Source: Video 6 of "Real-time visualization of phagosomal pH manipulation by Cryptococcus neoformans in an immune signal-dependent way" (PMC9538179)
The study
The authors label yeasts with a pH-sensitive dye, add them to macrophages derived from the human monocytic line THP-1, and film uptake live to follow the pH of the compartment (phagosome) holding each fungus. They compare Cryptococcus neoformans, other yeasts and different macrophage activation states.

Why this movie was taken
It shows the C. neoformans mutant cap60Δ, known to be defective in intracellular growth. Yeasts were coated with human serum (opsonized) before being added. Single merged view: grey is transmitted light; red is calcofluor white (CFW) staining of the yeast, recoloured from its original colour; green is pHrodo Green bound to the yeast surface, non-fluorescent at neutral pH and brighter as pH falls towards 4. One frame every 3 min; the printed number is minutes, 0 to 195. The scale bar is 10 µm according to the matching figure. The activation state of the macrophages in this movie is not clearly stated.

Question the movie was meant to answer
What happens over time to the pH around cap60Δ yeasts when they meet macrophages?

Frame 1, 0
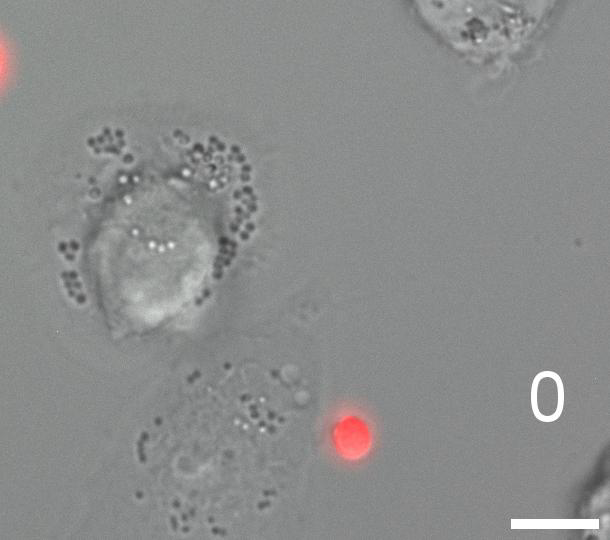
Human macrophages are about to meet a fungal pathogen, and the dye on the yeast will report how acidic its surroundings become. Serum opsonization should leave complement fragments, and perhaps antibody, on the yeast for macrophage receptors to bind. Actin-driven membrane then closes around the particle to form a phagosome. In other work, phagosomes fuse with endosomes and lysosomes and gain proton-pumping V-ATPase, often falling to about pH 5 within tens of minutes. C. neoformans can alter this maturation. CAP60 is needed to make the polysaccharide capsule, which normally hinders uptake and helps survival inside the host, so cap60Δ tests what happens without that protection. CFW marks the chitin-containing wall wherever the yeast is, whereas pHrodo should brighten only if its surroundings acidify.

At time 0 the visible yeasts appear to be outside the macrophages. One, about 5 µm across, lies beside the edge of a thinly spread macrophage, and a second is only partly in the field. Both show CFW without detectable pHrodo, as expected in near-neutral medium. A neighbouring macrophage has a thick central body and a thin skirt full of round granules, probably lipid droplets, so the cells look well attached. Contact with the nearby yeast is possible, but neither binding nor engulfment can be established yet.

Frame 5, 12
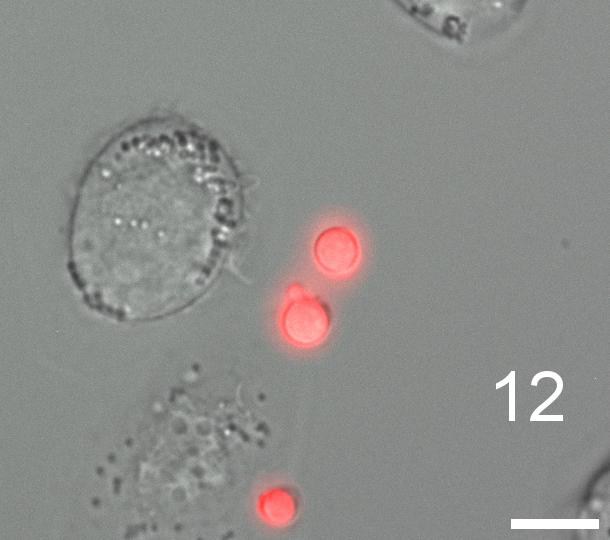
The granule-rich macrophage is reshaping and the yeasts are gathering close, but no phagosome has acidified. Its thick central body flattens and spreads from about 14.5 to 20 µm wide by 9 min, while the outer edge of its granule-filled skirt draws in slightly, from about 22 to 19 µm. The skirt is thus taken up into one compact oval, with the granules lying just inside its margin. Cytoplasm probably flows out into a thin region that was already attached, as actomyosin draws its edge in; focus may sharpen the outline, but the granules' new place inside it supports a real change. Thin projections remain on the side facing the yeasts. They could be filopodia or retraction fibres, and none clearly reaches a yeast.

Two more yeasts enter the field, one at 3 min and another by 6 min, and come to lie next to each other between the macrophages. Cryptococcus is non-motile, so medium flow or settling probably brought them. One carries a small bud, whose changing orientation suggests the yeast is still turning freely. The first yeast slides about 10 µm along the lower macrophage's margin by 6 min, then slows to a micrometre or so per frame, as if it has been caught there. All remain CFW-positive without detectable pHrodo, consistent with near-neutral surroundings.

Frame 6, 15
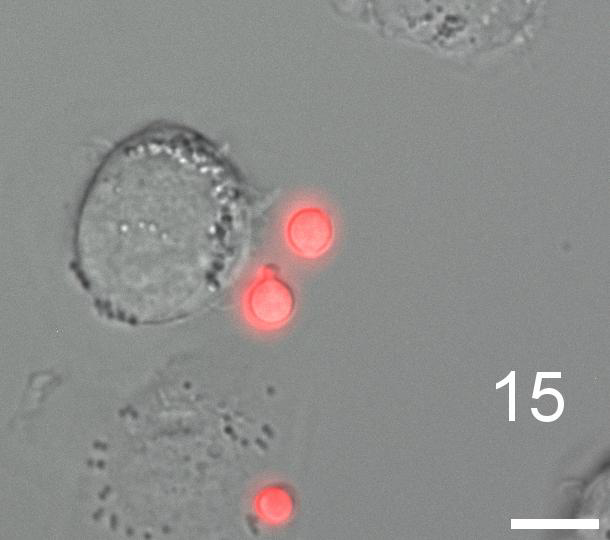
The granule-rich macrophage is now extending membrane toward the yeasts, the first change that looks like the start of capture. A thin veil, with its granules left behind it, emerges on the yeast-facing side. A projection above it comes close to the nearer end of the unbudded yeast, though contact is not resolved. This is probably new actin polymerisation in a ruffle or filopodium. Opsonin receptors could be triggering it, but the macrophage at the upper edge also flattens and ruffles with no yeast nearby, so it may be ordinary probing.

Both yeasts shift about 4 µm toward this macrophage, keeping their spacing, while the yeast beside the lower macrophage barely moves, consistent with tethering. Retracting projections could be pulling the pair in, but their matched motion equally suits local flow, or the two being stuck together. The budded yeast turns only slightly. Neither yeast is enclosed, and all three lack detectable pHrodo signal, so no acidified compartment has formed.

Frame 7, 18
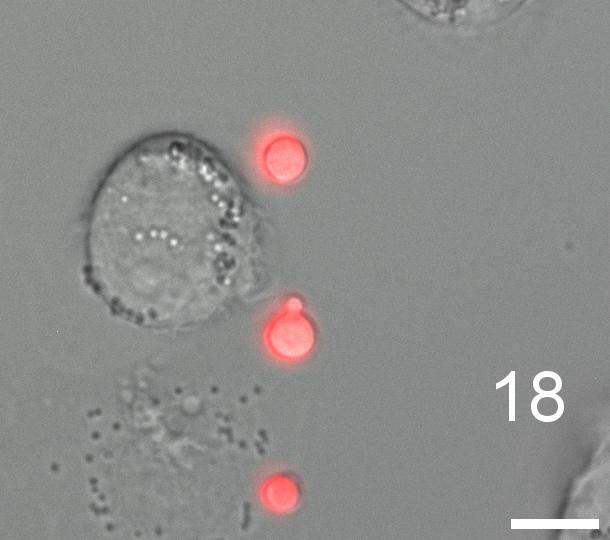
The granule-rich macrophage has not secured either nearby yeast: it keeps probing while they move apart. The unbudded yeast travels about 9 µm along the macrophage's flank as the budded one shifts about 4 µm the other way, doubling their spacing. This rules out the pair being stuck together, and uniform flow alone cannot explain it; local eddies or brief tugs from membrane projections remain possible. The projection near the unbudded yeast is gone, so any contact was probably transient.

The macrophage's thin veil has broadened into a ruffled lamella on the same side, its tip now close to the budded yeast, which suggests continued actin-driven protrusion. No cup encloses that yeast. Its bud looks rounder, more likely from turning or focus than from three minutes' growth. The lower macrophage shows central folds and a clear round vesicle, perhaps a macropinosome, while its neighbouring yeast stays close. The upper macrophage draws its edge back, so ruffling occurs without prey. No pHrodo signal is detectable.

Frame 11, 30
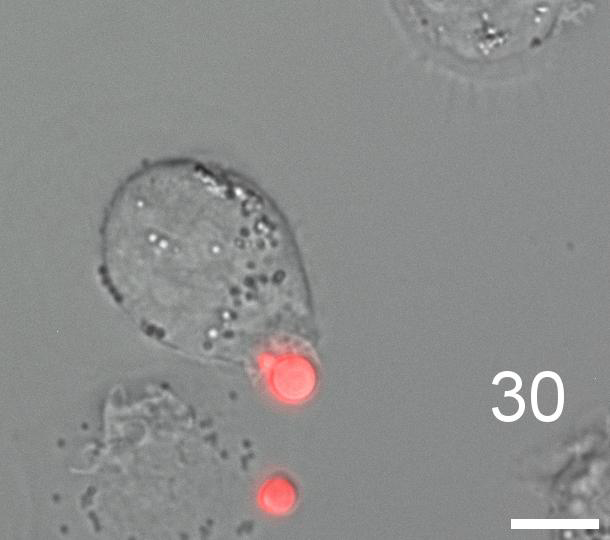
The granule-rich macrophage has now caught the budded yeast and appears to be building a phagocytic cup around it. Its earlier lamella collapses by 21 min without holding anything, so that was probing. A new protrusion reaches the bud side by 24 min, and by 27 min ruffled folds press against the yeast. The cell body then stretches into a pear shape pointing at its prey, with membrane around the near side at 30 min. This sustained, one-sided response fits opsonin receptors driving local actin polymerisation. The bud swings about a quarter turn between 24 and 27 min, probably pushed by the membrane. The yeast ends about 5 µm farther along, so the macrophage is following it rather than reeling it in.

The cup does not look closed, and no pHrodo signal is detectable, as expected before a sealed phagosome acidifies. The unbudded yeast has left this macrophage's side, while the one beside the lower macrophage stays put, unengulfed.

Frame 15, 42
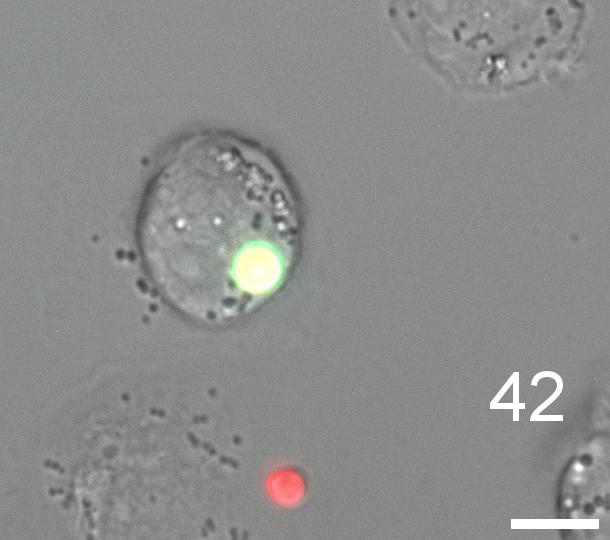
The granule-rich macrophage has swallowed the budded yeast, and its phagosome is acidifying fast. By 33 min thin membrane passes around the yeast's outer side. The macrophage is already pulling its pear-shaped front back, probably by actomyosin contraction, and by 36 min the yeast sits well inside a rounding cell body, still without detectable pHrodo. The inward ride continues to 42 min, ending about 12 µm from the yeast's 30 min position.

pHrodo appears at 39 min and is intense, already at the display limit, by 42 min, strongest against CFW at the yeast's rim, where the dye is bound. This lag of about 3-6 min after apparent enclosure fits a sealed phagosome gaining V-ATPase by fusing with endosomes or lysosomes, though neither sealing nor fusion is resolved. In mouse macrophages, a preliminary look at another acapsular mutant, cap59Δ, gave a similarly prompt switch, within minutes (PMC9589029). The signal gives no exact pH. The uneaten yeast beside the lower macrophage stays pHrodo-negative, so the switch is tied to uptake. The bud is no longer visible, more likely turned out of view than detached.

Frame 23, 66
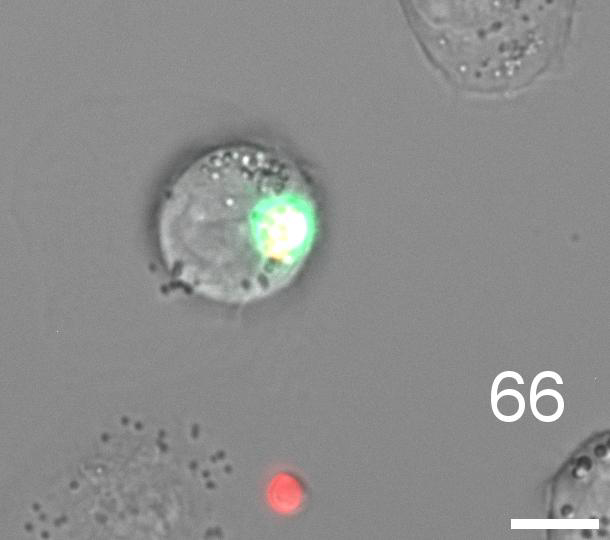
The phagosome stays acidic through this interval, with no sign that the cap60Δ yeast is neutralising or leaking it. pHrodo is at the display limit, which fits continued V-ATPase pumping but would hide small pH changes.

pHrodo comes to extend clearly beyond the CFW-marked yeast, its bright region widening from about 6 µm at 42 min to 8 µm at 60 min, then slightly less by 66 min. The growth accompanies the macrophage's rounding, when the phagosome probably rises out of focus, so spread light is the likelier cause. From 57 min the yeast's smooth outline also turns patchy. Dye-bearing surface material may be shedding into the acidic lumen, perhaps through lysosomal enzymes, but saturation and the granules crowding against the phagosome could produce the same pattern, so digestion or killing is not shown. A CFW-rich tip projects from the yeast's lower side from about 60 min and may be the bud turning back into view.

The macrophage rounds up further, and its phagosome and granule cluster swing the same way around the cell, suggesting its contents turn together. The uneaten yeast remains pHrodo-negative beside the lower macrophage, still supporting dependence on uptake.

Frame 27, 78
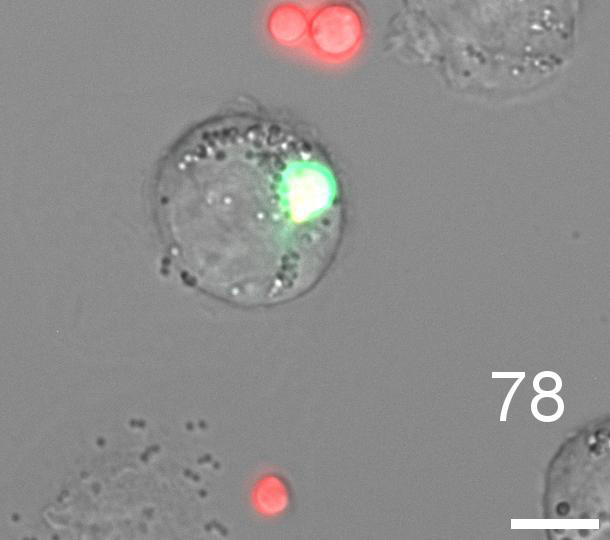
The macrophage that ate the budded yeast becomes active at its edge again while keeping its phagosome acidic. Ruffles and fine projections appear around its rim by 72 min, and its body widens from about 18 to 21 µm by 78 min. This reverses the earlier rounding, probably through renewed actin polymerisation and flattening. pHrodo stays intense throughout, giving no hint of neutralisation, though saturation could hide modest changes. From about 72 min a faint pHrodo haze reaches into the granule-rich cytoplasm beside the phagosome and strengthens by 78 min. It lies mainly on that side, whereas simple glare should surround the phagosome evenly, so dye carried into small acidic vesicles or tubules is a reasonable guess. Light scattered by the granules could still contribute, and no vesicle is resolved.

A joined pair of yeasts, probably mother and large bud, enters by 75 min and travels about 30 µm in 3 min, carried by flow. It keeps its spacing and ends near the upper macrophage's ruffle without clear contact. That macrophage was already ruffling at 69 min, so this need not be a response to prey. The pair and the yeast beside the lower macrophage, all uneaten, remain pHrodo-negative.

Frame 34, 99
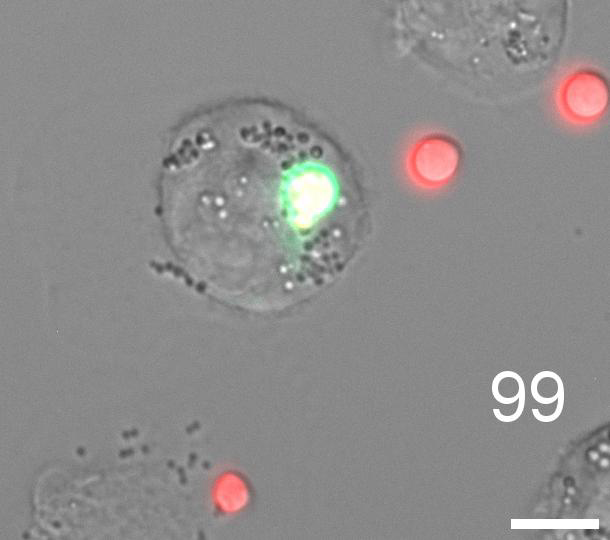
The macrophage holding the budded yeast keeps flattening, reaching about 24 µm across, while its phagosome remains strongly acidic. Its packed granules separate into looser clusters, consistent with the wider cell making room for them. pHrodo haze still trails from the granule side of the phagosome, and small, weak spots appear well away from it by 84-96 min, one about 10 µm off. Separate spots are hard to explain by glare, so dye may be moving into other acidic vesicles, probably by fission from the phagosome. Dye released into neutral cytosol would dim, so the haze is not evidence of rupture. The CFW-rich tip stays at the phagosome's lower end, as expected of the hidden bud.

The yeast beside the lower macrophage moves steadily inward, about 4.5 µm from 84 min, to its granule-bearing margin. Its slow, directed motion, while other yeasts drift 20 µm in 3 min, supports tethering and probably actomyosin pulling. Without pHrodo, it shows no acidified phagosome.

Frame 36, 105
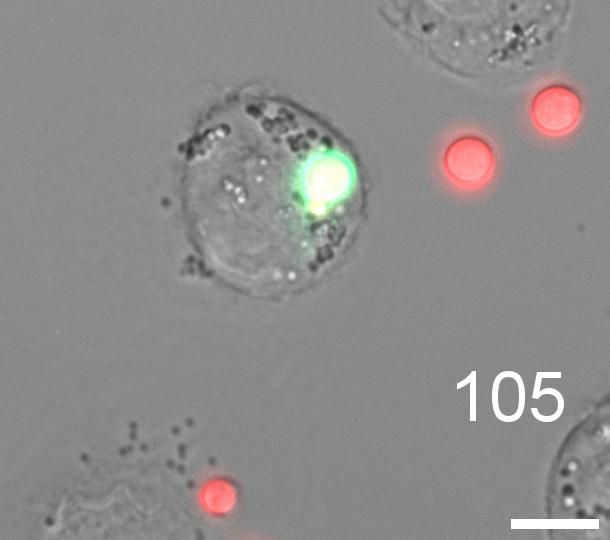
The macrophage that ate the budded yeast stops spreading and contracts again, while its phagosome stays strongly acidic. Its width falls from about 24 to 21 µm, mostly by drawing in the side away from the phagosome, and the granules outlying there bunch together, as expected if actomyosin tension rises and adhesions release. Fine ruffles persist along part of the rim. The phagosome shifts about 2 µm and ends closer to the plasma membrane, but nothing indicates fusion or expulsion.

The tip at its lower end now resolves into a small CFW- and pHrodo-bright knob, strengthening the case for the hidden bud, still acidified with its mother. The trailing pHrodo haze weakens between 102 and 105 min, so any dye outside the phagosome is not building up there.

The yeast beside the lower macrophage creeps another 1.5 µm inward, still without pHrodo. The free yeasts keep drifting, too fast to track individually; the upper macrophage's small ruffle near one at 102 min is gone by 105 min without capturing it.

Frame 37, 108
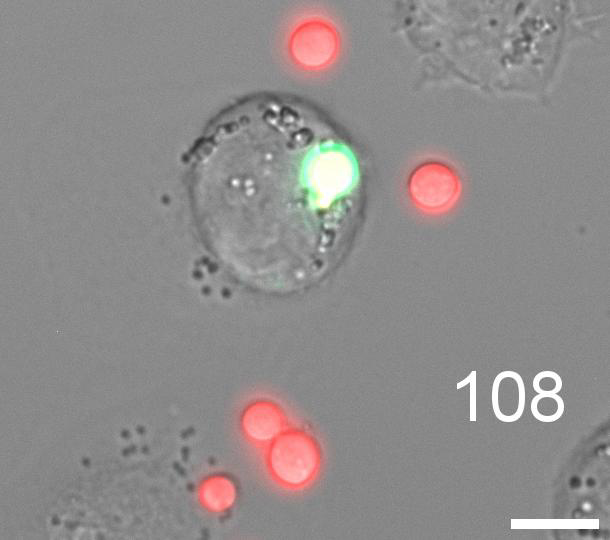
The macrophage that ate the budded yeast keeps rounding up and pauses its edge activity, while the phagosome stays strongly acidic. Its rim loses most of the fine ruffles and its body narrows slightly, to about 20 µm, as expected if cortical actomyosin tension outweighs protrusion. The outlying granules away from the phagosome fan out again beyond this rim, so the bunching at 105 min was brief; they probably lie in a thin, poorly visible skirt that is still attached. The phagosome barely moves and its bud-like knob remains pHrodo-bright. The faint trailing signal is no stronger, giving no support for growing dye export.

The upper macrophage does the opposite, pushing out angular veils and spiky projections from its previously smooth edge. Its nearby free yeasts have drifted off, so this looks like ordinary probing.

A joined pair drifts to within about 5 µm of the yeast beside the lower macrophage. That yeast hardly moves, which again favours tethering over flow. Every uneaten yeast remains pHrodo-negative.

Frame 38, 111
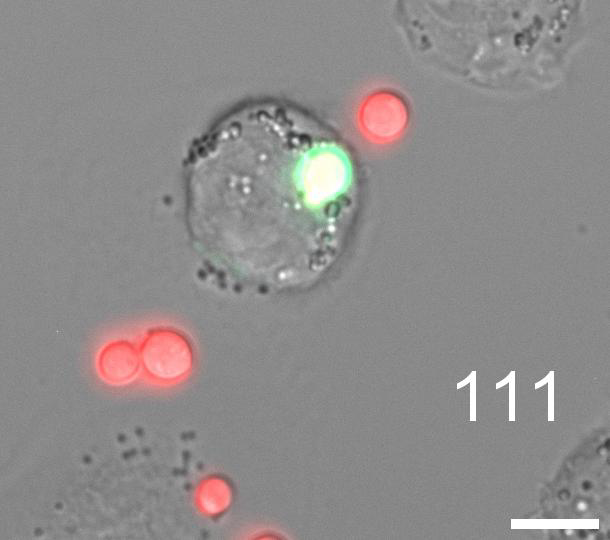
The macrophage with the swallowed budded yeast draws in more of its periphery while keeping the phagosome strongly acidic. Granules that had fanned out beyond its lower rim now line up along it, whereas the body stays about 20 µm wide. This fits retraction of the thin, still-attached skirt proposed earlier, probably under actomyosin tension; one isolated granule stays put, so withdrawal is incomplete. The phagosome shifts less than 1 µm, together with the cell. A faint pHrodo streak now lies near the lower rim, far from the phagosome. Dye in other acidic vesicles could explain it, but it is too weak to establish export.

A drifting yeast comes within about 2 µm of this macrophage without clear contact or a cup. The upper macrophage loses its spikes for a smooth, folded rim, so its probing was brief. The joined pair drifts about 18 µm and turns, while the yeast beside the lower macrophage moves under 0.5 µm, again supporting tethering. All uneaten yeasts remain pHrodo-negative.

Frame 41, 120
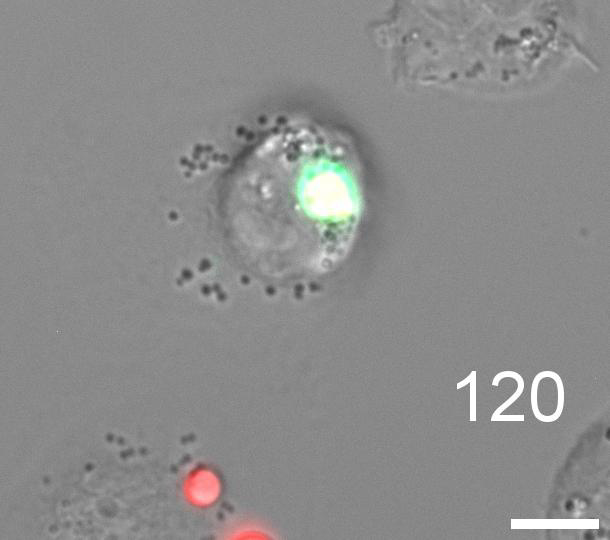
The macrophage that ate the budded yeast rounds up further, its thick body narrowing from about 20 to 16.5 µm, probably under cortical actomyosin tension. The side away from the phagosome withdraws most, but clustered granules remain several micrometres beyond it. They are probably held in a thin, attached skirt, so the alignment at 111 min was not lasting skirt withdrawal.

The phagosome shifts about 2 µm along the cell edge and stays intensely pHrodo-positive, so 80 min after acidification nothing suggests neutralisation. The haze that trailed it through the granules fades nearly to background by 120 min; its dye may have dispersed, been neutralised or left focus as the cell thickened. The bud-like end swings toward the plasma membrane, implying rotation of the yeast or the whole phagosome. A very faint pHrodo patch beside the stranded granules could be dye in vesicles, but is near background.

The yeast beside the lower macrophage moves about 1.7 µm inward, mostly after 117 min, and granules now flank its outer side too. It may sit on or within the thin periphery, but without pHrodo it shows no acidified phagosome. The nearby free yeasts drift away uncaptured.

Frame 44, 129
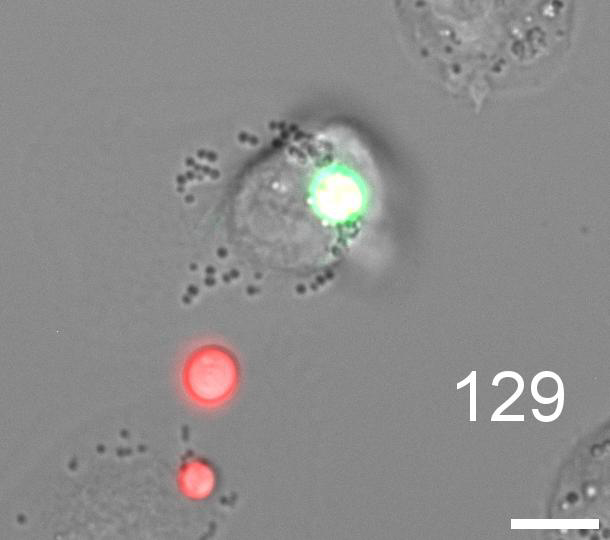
The macrophage that ate the budded yeast shifts from general rounding to one-sided protrusion, still with a strongly acidic phagosome. From about 126 min a smooth, out-of-focus swelling bulges beyond the rim on the phagosome side and enlarges by 129 min. A bleb, driven by cortical tension, or a raised actin ruffle could explain it. The cell body shifts about 1 µm the same way, while granule clusters remain opposite, rearranging within what is probably the thin attached skirt.

The phagosome moves about 1 µm and looks rounder as its flattened, bud-like end disappears, suggesting its contents turned. Faint pHrodo recurs among the outlying granules at 126-129 min, modestly favouring dye-bearing vesicles, though still near background.

A larger free yeast, probably one individual, passes the yeast beside the lower macrophage and drifts about 18 µm between 126 and 129 min. Its neighbour moves only about 1 µm, again supporting tethering. Both remain pHrodo-negative. The upper macrophage withdraws its spikes, then extends a new one without prey nearby.

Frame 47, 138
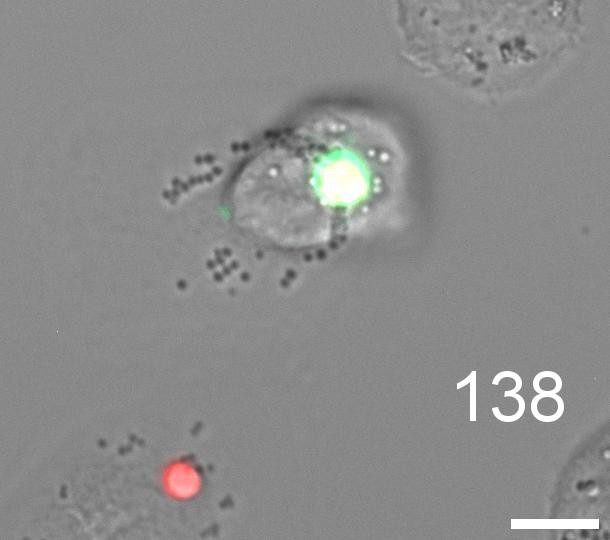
The macrophage that ate the budded yeast turns its one-sided swelling into a sustained thick protrusion, while the phagosome stays strongly acidic. The body lengthens from about 16.5 to 20 µm, mainly on the phagosome side. Bright vesicles or lipid droplets appear between phagosome and new edge from 135 min. Its persistence for about 12 min and these contents favour an actin-supported pseudopod over the simple bleb considered earlier. Opposite it, outlying granules line up in a row, perhaps along cytoskeletal tracks in the thin skirt.

The phagosome shifts under 2 µm and shows no loss of pHrodo. Faint signal across the cell, about 13 µm away, becomes a compact spot at 138 min, strengthening the case for dye in a separate acidic vesicle, though its route from the phagosome is unseen.

The large free yeast is gone by 132 min. The yeast beside the lower macrophage moves about 1.7 µm inward, mostly after 132 min, still pHrodo-negative: it is being drawn over or into the periphery without detectable acidification.

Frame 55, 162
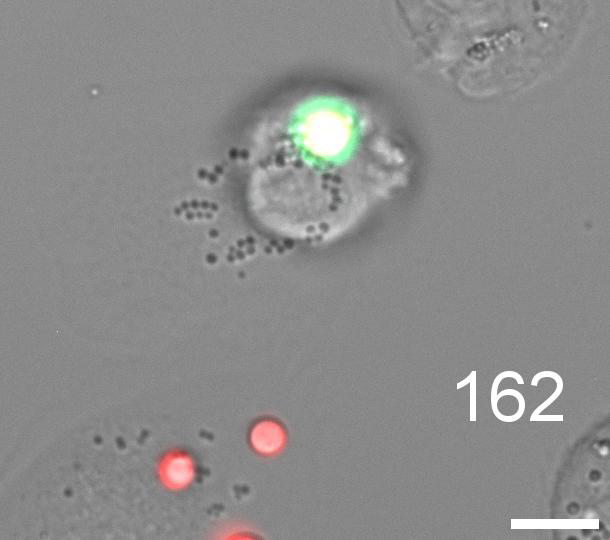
The macrophage that ate the budded yeast abandons its broad pseudopod and rounds up again, and its phagosome remains strongly acidic about two hours after acidification began. From 147 min the front narrows to a knob, and by 159-162 min it is a short, folded ruffle, as expected if actin support is lost locally and actomyosin draws the membrane back. The phagosome travels about 5 µm to the cell margin, away from the smooth oval region that is probably the nucleus. Its CFW-rich, bud-like tip is visible at about 144-153 min, then turns out of view, again suggesting rotation. The pHrodo halo widens to about 7.5 µm by 162 min; the phagosome may be swelling, but defocus as the cell thickens is at least as plausible, as during the earlier rounding.

The separate pHrodo spot dims from 141 min, recurs faintly on the same side of the cell until 159 min and is undetectable at 162 min. Its return over several frames still favours dye in a small acidic vesicle; loss of focus or of acidity could end it, and its route from the phagosome remains unseen.

The yeast on the lower macrophage shifts about 1.5 µm by 141 min, then nearly stalls. It and two newly arrived yeasts remain pHrodo-negative.

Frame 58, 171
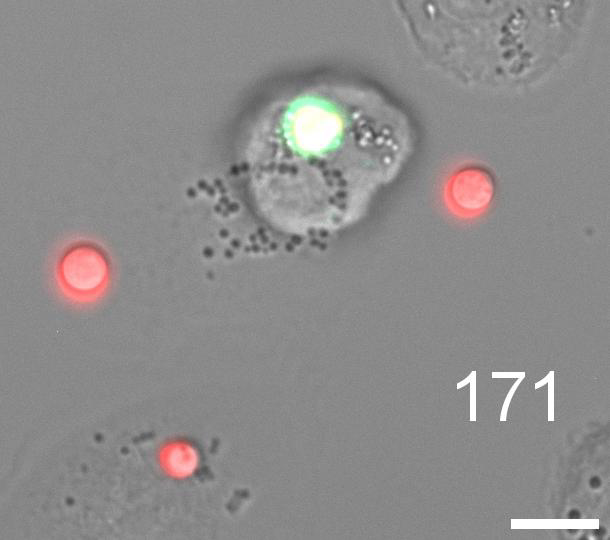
The macrophage that ate the budded yeast rebuilds its front, and the phagosome still stays strongly acidic. By 168 min the short, folded ruffle fills out into a smooth, thick lobe with a cleft beside the probable nucleus, and by 171 min the lobe broadens and the cleft opens out. Bright granules move into it, probably lipid droplets lying higher in the cell. Renewed actin protrusion or cytoplasm pushed forward by cortical tension could explain this. A free yeast is about 4 µm from the lobe at 171 min, but the lobe formed while that yeast was much farther away, so it need not be a response to prey.

The pHrodo halo narrows to about 7 µm, so the earlier widening was more likely defocus than lasting phagosome swelling. Faint pHrodo specks recur elsewhere, too weak to establish export.

The yeast on the lower macrophage shifts only about 1 µm while a larger yeast passes close by and leaves, again supporting attachment. All uneaten yeasts remain pHrodo-negative.

